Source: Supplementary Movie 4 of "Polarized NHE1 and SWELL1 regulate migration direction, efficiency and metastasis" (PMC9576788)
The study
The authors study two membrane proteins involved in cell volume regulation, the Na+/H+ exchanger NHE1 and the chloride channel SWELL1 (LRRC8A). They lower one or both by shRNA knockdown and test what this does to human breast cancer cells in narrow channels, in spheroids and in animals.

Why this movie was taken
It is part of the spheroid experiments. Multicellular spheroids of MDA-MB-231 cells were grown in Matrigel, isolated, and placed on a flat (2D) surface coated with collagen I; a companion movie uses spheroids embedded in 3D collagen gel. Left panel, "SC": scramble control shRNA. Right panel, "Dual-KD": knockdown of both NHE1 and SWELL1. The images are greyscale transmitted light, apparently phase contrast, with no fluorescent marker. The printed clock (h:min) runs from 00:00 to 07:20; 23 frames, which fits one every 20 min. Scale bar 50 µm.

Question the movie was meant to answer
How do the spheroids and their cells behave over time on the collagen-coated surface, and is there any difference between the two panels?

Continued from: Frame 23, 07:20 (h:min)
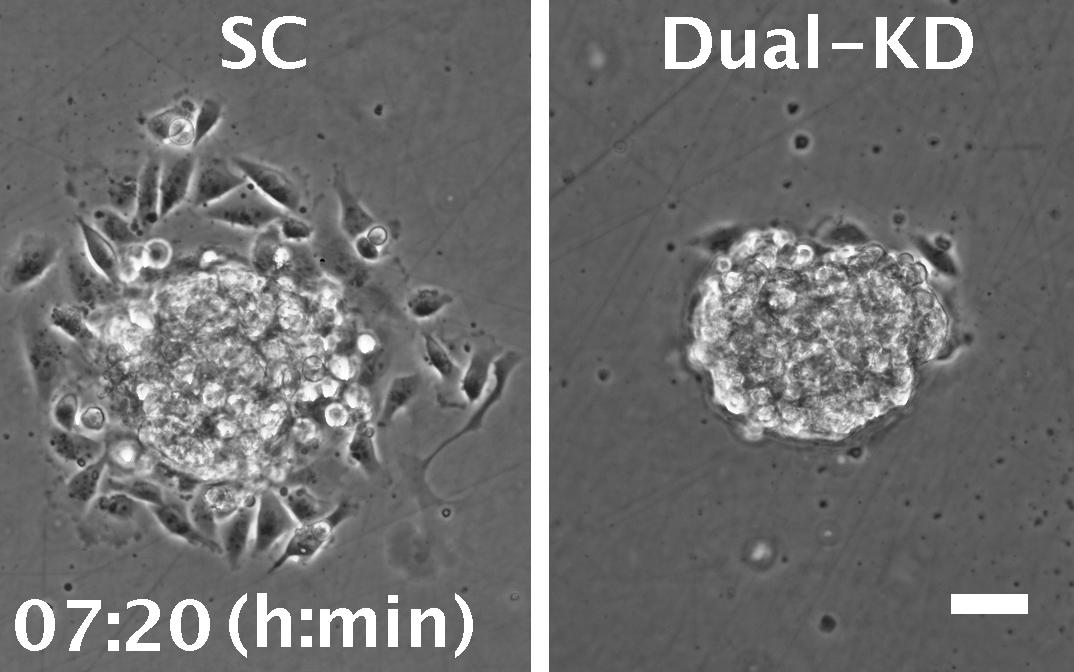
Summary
MDA-MB-231 cells leave a spheroid when integrin-based grip and actin-driven traction on collagen overcome cell–cell cohesion. NHE1 and SWELL1 could assist through pH, ion and water transport, but none of these is visible here.

At 00:00 both spheroids are compact, the control somewhat larger. Control edge cells loosen by 01:20, and flattened cells are clear by 02:20, though a focus change at 01:40 blurs the exact onset. More cells then appear on the collagen, probably from beneath the rim, making partial fringes by 04:20 and a nearly continuous one by 05:20. One very flat cell leads from about 03:20, its lamella advancing about 25 µm per hour. From 06:40 the wider front advances, and by 07:20 the leading cells lie roughly 100 µm from the core, some separated from those behind. Cells repeatedly round and re-spread, and a thick core remains as a reservoir.

The dual-knockdown spheroid nearly keeps its size while its rim bulges and rearranges. It slides as a whole by about 17 µm by 01:40 and then back, past stationary particles, so it seems weakly anchored for the first hours. A possible first contact appears at 05:00, more at 06:20–06:40, and a few flattened cells are convincing at 07:00–07:20.

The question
The control cells attach, spread and disperse, whereas dual-knockdown cells largely stay in the aggregate. Over the movie the area covered by the control and its attached fringe grows about 2.5-fold, that of the knockdown by less than a fifth. At 04:20 the control has many flattened cells and the knockdown none visible; at 06:00 the knockdown has at most one doubtful strip. At 07:20 the difference is still large, roughly thirty-five to forty dispersed control cells, a few of them rounded, against three or four. Dispersal after knockdown is therefore delayed and reduced, not abolished. The companion 3D-gel movie agrees: its knockdown spheroid also sheds fewer cells than the control over 24 h, but does shed some.

The movie answers the descriptive question clearly but the cause only partly. With one spheroid per condition, starting size and shape, cohesion, settling or retained Matrigel could contribute. It cannot separate NHE1 from SWELL1, or adhesion from motility, and it ends as knockdown cells begin attaching.

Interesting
First, the knockdown spheroid slides freely early, and later the few cells that attach look flattened, one spindle-shaped. The main block may be first contact or release more than spreading itself, although these cells could be incompletely depleted, and rolling or uneven settling could cause the slide. Confidence is low to moderate. Plating dissociated cells on collagen, staining for both proteins, a gentle wash-off test of whole spheroids and longer filming would test this.

Second, knockdown rim cells bulge for hours without dispersing, and some clear domes persist for at least one frame interval. Disturbed volume control is possible, but control cells bulge too, so confidence is low. Volume imaging with membrane and death dyes, plus osmotic shifts or re-expression, would help.

Third, control cells round and re-spread while dispersing, and the pair at the upper shoulder (06:00–07:20) resembles division. Adhesion turnover is likely, and division of that pair moderately likely. Labelled histones and paxillin would distinguish them, and blocking mitosis would show how much division feeds the fringe.

